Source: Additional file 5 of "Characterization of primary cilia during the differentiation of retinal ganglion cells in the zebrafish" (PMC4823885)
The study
The authors use live confocal and electron microscopy to examine primary cilia in the embryonic zebrafish retina while retinal ganglion cells (RGCs) form, and test what disrupting cilia does.

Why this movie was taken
It is part of the description of cilia in normal, untreated RGC neuroblasts at later stages of differentiation. Cells from double transgenic embryos (atoh7:gap-RFP/Arl13b-GFP) were transplanted into unlabelled wild-type hosts, so only scattered cells are visible. Magenta is membrane-targeted RFP in RGC progenitors and neuroblasts; green is Arl13b-GFP, which marks the cilium's axoneme. Single panel, a 3D projection of a confocal stack (about 60 planes, 1 µm apart) of an anaesthetised embryo. Apical is up, basal down. Labels: asterisk, cell body followed; pc with arrowhead, primary cilium; ax, axon. Imaging in these experiments began around 30 h post-fertilization. The printed clock (h:min) runs from 00:00 to 13:50, apparently in 10 min steps; some frames are repeated. No scale bar in the frames shown.

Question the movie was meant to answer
Where is the primary cilium in this neuroblast over time, and does its presence or position change as the cell differentiates?

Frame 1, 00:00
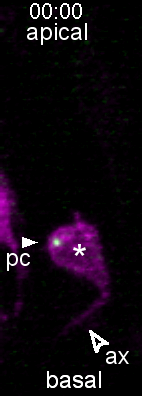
RGCs are the first neurons born in the vertebrate retina. Their progenitors span the neuroepithelium, and in such cells the centrosome, as basal body, normally holds a primary cilium at the tip of the apical process, facing the ventricular space. After the final division, the atoh7-expressing neuroblast moves its soma basally, grows an axon along the basal surface and withdraws its apical process, which should carry the cilium inward with it. The cilium is a microtubule-based antenna whose membrane is rich in the small GTPase Arl13b, so Arl13b-GFP shows whether one is present and where, while membrane RFP outlines the cell. The movie asks whether this neuroblast keeps its cilium, and where, as it matures.

This cell is already well into differentiation: its rounded soma lies basally, an axon leaves its basal side and bends sharply, probably on meeting the basal surface, and only a short stub remains apically. That stub could be the last of the apical process or an early dendrite. The cilium has therefore probably left the apical surface already: a single compact Arl13b spot sits at the soma's side, slightly apical of its middle and away from the stub. In projection, I cannot tell whether it protrudes outside or lies in a membrane pocket.

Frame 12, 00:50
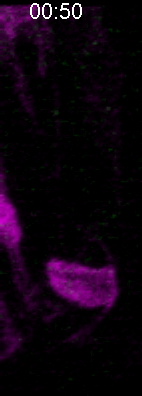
The neuroblast first shifts its cilium within the soma, then loses its Arl13b signal in steps, while its axon persists. The spot stays toward the side wall at 00:10 and lies nearer the middle and basal side of the soma by 00:30, somewhat dimmer. At 00:40 a remnant with about a third of the 00:10 signal sits at the side wall, next to a newly visible patch of RFP-rich membrane, and at 00:50 no spot is distinct. Soma membrane RFP stays steady, so general signal loss is an unlikely cause. A fade over about half an hour fits axoneme resorption, or Arl13b leaving the cilium, better than sudden shedding of a whole cilium, which is the commoner route in cultured mammalian cells (PMC6699714). Turning or sinking out of view could also contribute, and one missing time point cannot show whether the loss lasts.

The soma also settles basally and flattens after the apical stub disappears, probably as the cell adjusts to its crowded layer; some of the shift may be tissue drift. Soma rotation could likewise explain part of the cilium's movement. A faint thread at its apical corner at 00:50 may be a new neurite.

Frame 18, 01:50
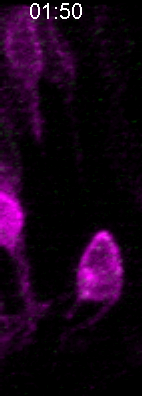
The neuroblast has now gone about an hour without a distinct Arl13b spot, which makes a momentary lapse in detection less likely and favours axoneme disassembly or sustained loss of Arl13b from the cilium. Pale flecks at the soma's basal side at 01:40 and 01:50 might be weak Arl13b signal, but they are too faint to call a returning cilium.

Meanwhile the soma rounds up by 01:00, then narrows, and is a tapered teardrop by 01:50. Neighbouring cells also look different at 01:50, so a shift in the imaged volume may exaggerate that last step. From 01:00 gap-RFP concentrates in a basolateral patch, away from the axon's exit. It could be Golgi or endosomal membrane, often grouped around the centrosome, or simply folded plasma membrane. A short second basal process appears below it at 01:20 and is seen again at 01:50, perhaps an exploratory neurite, while the axon persists. The apical thread seen at 00:50 did not last, so it was not a stable neurite.

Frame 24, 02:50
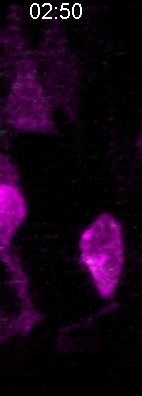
The neuroblast probably has a small cilium again, now on the basolateral side of its soma. A weak, pale Arl13b focus recurs there from 02:00, about three-quarters of the way down the soma, is clearest at 02:20, where the authors mark it, fades by 02:40, and returns weakly at the wall, somewhat more apically, at 02:50. This recurrence makes the flecks at 01:40 and 01:50 more likely to have been real signal, so the gap may have been shorter than I judged. The cell may be rebuilding an axoneme from a basal body now lying basolaterally, or a surviving short cilium may be regaining Arl13b. The focus lies by the RFP-rich patch, which would fit Golgi or endosomes near the centrosome, though overlap with bright membrane weakens the call.

The soma broadens, forms a brief apical peak at 02:20, then narrows into a spindle tapering toward the persistent axon. The second basal process is gone, so it was transient. A more apical neighbour's soma moves basally while the bright neighbour barely shifts, suggesting genuine translocation.

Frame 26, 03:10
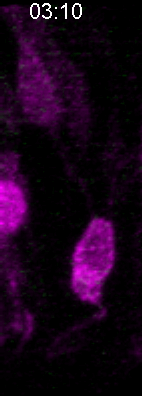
The neuroblast does have an Arl13b-positive structure in this period, but only intermittently detectable. At 03:00 a compact focus, clearer than any since 00:30 and marked by the authors' arrowhead, lies at the apical edge of the RFP-rich region, nearer the soma's middle in projection than the wall position at 02:50. By 03:10 no distinct focus remains, although soma RFP is still strong.

Such quick reversals fit a very short cilium whose Arl13b content, depth or orientation varies at least as well as full cycles of axoneme assembly and disassembly. They weaken my 01:50 inference of sustained loss. An Arl13b-bearing vesicle near the centrosome is another possibility.

The RFP-rich region spreads across the basal half of the soma, probably as internal membranes rearrange or the cell turns. The axon persists, now with a small kink near its exit. The apical neighbour shows a thin basal process at 03:00, barely detectable at 03:10, while its soma advances little further.

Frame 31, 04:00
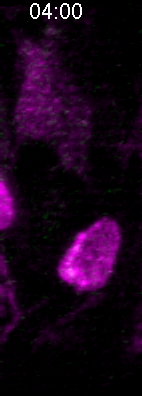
The neuroblast still shows a small Arl13b-positive structure on the same side of its soma, and detection remains intermittent. The focus reappears at the basolateral wall at 03:20, then lies slightly more apically against the RFP-rich patch at 03:30; both are marked by the authors' arrowheads. Afterwards only pale flecks within that patch remain, including one at its basal end at 04:00, too mixed with bright membrane to call a cilium. This repeated return to one side favours a persistent short cilium or basal body there over random vesicles, though it does not prove it.

The RFP-rich membrane gathers from the basal half into a lateral crescent, so the spread at 03:10 was temporary. This fits Golgi or endosomes regrouping near the centrosome, or soma rotation. The soma broadens, then tilts; its axon persists but is fainter by 04:00.

Above, a thin process reaches basally by 03:30, and a dimmer soma then extends along roughly the same path, perhaps a neuroblast translocating while attached basally.

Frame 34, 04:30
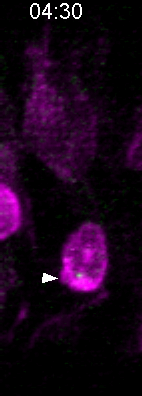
The neuroblast again shows a compact Arl13b focus on the basal side of its soma, and the focus moves together with the RFP-rich membrane. No distinct spot is visible at 04:10. By 04:20 a pale focus sits inside the basolateral patch, and at 04:30 a clearer one lies at the patch's apical edge, farther from the side wall; the authors mark both. The patch meanwhile changes from a lateral crescent to a basal cap, curving around a dimmer interior that is probably the nucleus.

This arrangement resembles 03:00 and strengthens the case for a short cilium at a centrosome grouped with Golgi or endosomes. The soma also becomes more upright, so rotation could carry both signals and bring the cilium into better view without new axoneme growth. A ciliary pocket or vesicle remains possible.

The axon is distinct again at 04:10 and still present at 04:30, so its faintness at 04:00 was not retraction.

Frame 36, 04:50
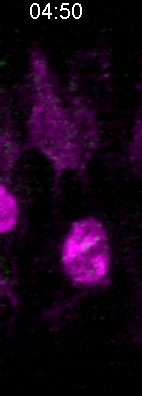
The neuroblast moves its RFP-rich membrane out of the basal part of its soma within 20 minutes, and its Arl13b signal goes with it, becoming indistinct. At 04:40 the focus, marked by the authors, is paler and more diffuse, still about 70% of the way down the soma, while the basal cap remains. By 04:50 the cap has given way to an oblique band across mid-soma and a separate patch basally, on the side opposite the earlier cilium. Pale signal is drawn out along the band to its apical end, where the membrane is dimmer, so it probably includes Arl13b and not only bleed-through, but it is too smeared to place a cilium.

Golgi or endosomes may be redistributing together with the centrosome, or the soma may be turning; a plasma-membrane fold could also produce the band. Any of these could obscure or stretch out a short cilium, so this loss need not mean axoneme disassembly. One such joint move is suggestive but does not prove that cilium and patch are linked.

The axon persists, though fainter at 04:50. Above, the dimmer cells extend thin basal processes without clear somal advance, probably probing or attaching basally.

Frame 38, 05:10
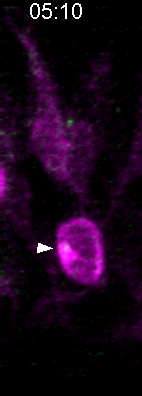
The neuroblast regains a compact Arl13b focus by its side wall, again together with its RFP-rich membrane, but now about halfway along the soma and no longer in its basal third. The oblique band of 04:50 lies along that wall by 05:00, with a pale spot midway. By 05:10 it is a wedge indenting a dimmer oval, probably the nucleus, and the focus, marked by the authors, sits at the wedge's apical edge. Cilium and patch thus appear to have moved apically together within about 20 minutes. This supports a short cilium at a centrosome grouped with Golgi or endosomes, and makes disassembly at 04:50 less likely. Soma rotation could still produce the changes, and bright membrane still blurs the focus.

The axon remains, but faintly.

Above, a distinct Arl13b punctum appears at 05:00 and persists at 05:10 where the two dim somata overlap, probably a cilium of one of them, though I cannot assign it. One of these cells shows a longer, thinner apical process by 05:10; the bright neighbour's shift out of view and back suggests that tissue drift contributes.

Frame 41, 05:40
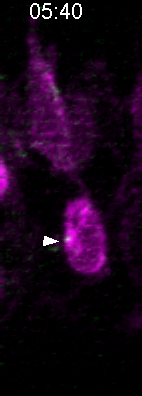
The neuroblast keeps an Arl13b-positive structure on one side of its soma throughout, giving the longest unbroken run of detection since the early frames, from 05:00 to 05:40. The focus holds the same lateral offset from the soma's centre while the soma narrows and the RFP-rich wedge thins and spreads apically, so by 05:30 it lies at the side wall and by 05:40 it looks more distinct, near mid-soma. This makes bleed-through from bright membrane less likely and favours a short cilium, probably at the cell surface or in a shallow pocket. It also suggests that nearby membrane often hides the cilium.

The soma lengthens and shifts slightly apically while the bright neighbour barely moves. The axon is barely detectable by 05:40, which need not mean retraction given earlier fading.

Above, the Arl13b signal shifts apically and becomes a short streak along the dim cells' shared border, perhaps a cilium moving or turning, though its owner remains uncertain. A fine process from these cells appears to reach the neuroblast's apical end.

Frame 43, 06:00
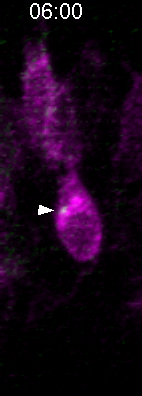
The neuroblast's whole soma lengthens and moves apically, carrying its cilium and RFP-rich membrane with it. The Arl13b focus travels farther than the soma's centre, mostly by 05:50, but ends about 40% of the way down the soma, close to where it lay at 05:30, so it holds a place just apical of mid-soma more than it travels to a new one. At 05:50 it is a pale blur within a compact membrane patch. By 06:00 it is crisp again at the same side wall, and the membrane arches over a dimmer oval, probably the nucleus. The two staying together through this change fits a centrosome with its Golgi or endosomes lying apical of the nucleus, although nuclear movement or soma rotation could produce the same pattern.

The soma tapers apically into a teardrop. The taper could be a new apical process, but it meets the dim cells' basal end, so overlap is possible. The bright neighbour does not move apically, so tissue drift alone is an unlikely cause. The axon is clear at 05:50, confirming that it had not retracted, then fades again.

Above, the dim cells' Arl13b streak breaks up and a more diffuse signal appears farther basally by 06:00, so its owner remains uncertain.

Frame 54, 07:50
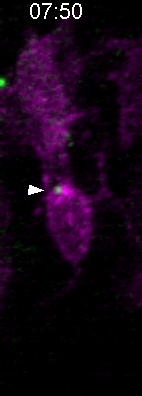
The neuroblast now has its cilium at the apical pole of its soma, opposite the axon, and appears to be sprouting dendrite-like processes there. At 06:10 the Arl13b focus at the side wall is the clearest since the early frames, yet from 06:20 to 07:10 none is distinct, while the RFP-rich patch stays in the apical half and reaches the apical edge. A faint focus returns at 07:20 on the soma's apical shoulder beside the patch, is compact at 07:30, and is crisper at 07:50. Loss within 10 minutes and return beside the same membrane again favour a short cilium, intermittently hidden or low in Arl13b, at a centrosome grouped with Golgi or endosomes. Between these times the focus has gone from about 40% of the way down the soma to its apical fifth, so the pair is now polarised away from the axon.

The apical taper of 06:00 gives way to thin threads by 06:40, and a blunt, cornered soma by 07:00. The two threads reaching the dim cells could be either cell's processes. A branched process at the other apical corner by 07:30 is more likely the neuroblast's own, because a short spike grows from that corner at 07:10 to 07:20; it is probably an early dendrite, and apically placed Golgi could supply its membrane. The axon persists, clearest at 07:10.

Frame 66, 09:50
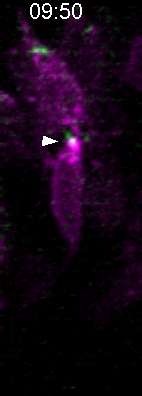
The neuroblast now keeps its cilium at the apical pole of its soma, opposite the axon, in its steadiest display so far. The Arl13b focus gains signal from 08:00, first looks elongated at 08:10, and is a short rod by 09:00, about one and a half times as long as the earlier spot and extending beyond the soma's membrane outline; it lies just outside the outline at 09:10. This favours a surface cilium over an internal vesicle, lengthening, gaining Arl13b or simply turning side-on. By 09:50 it overlaps the RFP-rich patch. A second, weaker Arl13b signal appears as a streak across the patch at 09:30 and remains on that side at 09:50; it could be another cell's cilium or shed or trafficked membrane.

The soma narrows into a spindle and its apical end draws out, carrying the patch and cilium to its tip. This is probably a dendrite-like process forming, with Golgi or endosomes at its base. The branched process I called an early dendrite joins a long neighbouring process by 08:20 and fades by 09:00, so it may be that neighbour's. The axon persists, faint by 09:50.

Above, a bright Arl13b spot beside the dim cells until about 09:00 is probably another cell's cilium. Within the dim cells Arl13b gathers apically, becoming a short streak by 09:50, probably an apical cilium.

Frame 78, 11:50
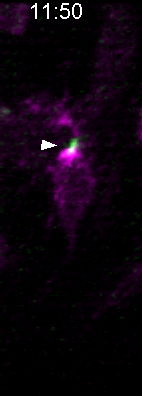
The neuroblast holds its cilium at the apical pole of its soma, opposite the axon, as the cilium enlarges and an apical arbor appears to form beside it. The Arl13b structure is a compact spot at 10:10 and again at 10:50, an oblique rod at 11:10, a spot beside the apical process at 11:30, then a rod rising from the RFP-rich patch at 11:50. A short surface cilium swivelling around a fairly stable base explains the alternation, but swivelling alone does not explain the growth: between 10:50 and 11:50 total Arl13b signal more than doubles and the rod's visible length nearly doubles, while soma RFP does not rise. The cilium is therefore probably lengthening or loading Arl13b. The weaker Arl13b spot on the other side of the patch persists to about 10:50, then is lost.

The patch draws into a tapered apical stalk by 10:50 and extends along it by 11:30, before compacting at its base. This fits Golgi or endosomes supplying a dendrite. Fine, patchy membrane spreads above the stalk as the dim cell withdraws apically, making the neuroblast a likelier owner of these processes, though a neighbour's process still overlaps. The soma rounds at 10:30, then tapers again; the axon remains faintly traceable at 11:50.

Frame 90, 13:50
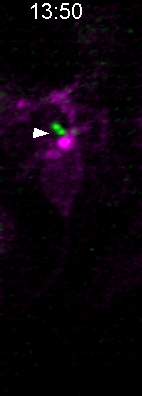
The neuroblast ends the movie with a cilium at its apical pole, at the base of what now looks like its first dendritic arbor and opposite its axon. The Arl13b rod lies along the apical stalk, reaching its greatest visible length at 12:50, tilts away by 13:10, looks shorter at 13:30, and at 13:50 projects clear of the RFP-rich patch as two beads. A surface cilium pivoting about a base held near the Golgi or endosomes would explain this; the beads could reflect uneven Arl13b or bending.

By 12:10 the stalk is continuous with an arching process, which spreads sideways into branches by 12:50, well separated from the dim cell above. This strengthens the neuroblast's ownership. Lateral spread suits RGC dendrites entering the forming inner plexiform layer, though the branches keep remodelling. A thinner process also slants basally from the stalk's base past the soma at 12:30 and again at 13:30; in other zebrafish RGCs, early dendrites explore several directions before the arbor becomes apical (PMC2988773). The patch rounds up at the stalk's base by 13:50, and the axon is still traceable.

The cilium has thus moved from the side of the soma to its dendritic pole; whether the earlier gaps were true disassembly remains unsettled.

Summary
RGC neuroblasts detach apically, settle basally and grow an axon before building dendrites. This cell already has an axon at 00:00, which remains traceable, intermittently faint, to 13:50. Its Arl13b-positive cilium starts at the side of the soma, shifts basally by 00:30, fades to a remnant at 00:40 and is undetectable at 00:50. From about 01:40 to 04:40 a small focus comes and goes in the basal half, beside membrane rich in gap-RFP, probably Golgi or endosomes around the centrosome. Between 04:40 and 05:00 focus and patch shift together to about mid-soma, and both stay near there, slightly apical, until 06:10. After another gap (06:20–07:10) the cilium returns faintly at 07:20 and reaches the apical pole by 07:40. It is a short rod by 09:00, gains signal and length between 10:50 and 11:50, and later changes angle as if pivoting on its base. An apical stalk forms by 10:50 and joins spreading branches between 12:10 and 12:50, probably the first dendritic arbor. In this cell the order is axon first, then an apical cilium, then a clear arbor. Soma rotation and tissue drift may contribute to some of these movements.

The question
The movie answers position clearly, but presence only partly. The cilium is lateral at 00:00, basal or basolateral when seen at 02:00–04:40, near mid-soma at 05:00–06:10, and at the apical pole, opposite the axon, from 07:40 to 13:50, beside the probable dendrites. So its position changes as the cell differentiates. Detection also changes: no distinct cilium is visible from 00:50 to 01:30, at 03:10, at 04:50 (only a smeared streak) or from 06:20 to 07:10, whereas a clear rod is present late. Arl13b alone cannot separate disassembly from a short, hidden or Arl13b-poor cilium. Another untreated RGC from this study (Additional file 4) also loses a marked cilium for about four hours after its apical process retracts, then regains one at its apical pole as processes form there, so the gap and the final position are not unique to this cell. In chick neural tube, newborn neurons likewise keep an Arl13b particle that regrows into a cilium (PMC7252506). None of this shows that the cilium directs dendrite growth.

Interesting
1. The cilium and RFP-rich patch are apical by 07:40, hours before the clear arbor at 12:10–12:50, but both were basal earlier. Electron microscopy finds RGC Golgi at either pole when an axon but no dendrite is present (PMC2988773), which fits; centrosomes in wild-type zebrafish RGCs were reported static and apical (PMC3087191), which does not. The early focus may therefore mark a displaced centrosome, a rotated soma or an internal Arl13b compartment. I am fairly confident of the order, but not of cause. Centrosome and Golgi reporters, with centrosome ablation before 05:00, would test it.

2. The Arl13b signal is strong at first, flickers for hours at a fraction of that level, then becomes a steady rod, with about five times the 03:00 signal by 12:00. It rises while soma RFP falls, so brighter imaging is not the reason. The cilium may lengthen or stabilise as dendrites form. Imaging a basal-body marker with a second axonemal or ciliary-membrane marker, at finer intervals, would separate regrowth from Arl13b trafficking or concealment.

3. The soma's membrane RFP declines gradually from about 05:40, to less than a third of its plateau by 13:50, while the patch stays bright. The atoh7 transgene may be switching off as older protein collects in endosomes or lysosomes; bleaching could also contribute, and greater depth alone fits poorly with the rising Arl13b signal. My confidence is low. A constitutive membrane marker, a lysosomal reporter and photoconversion of the membrane protein would distinguish these.

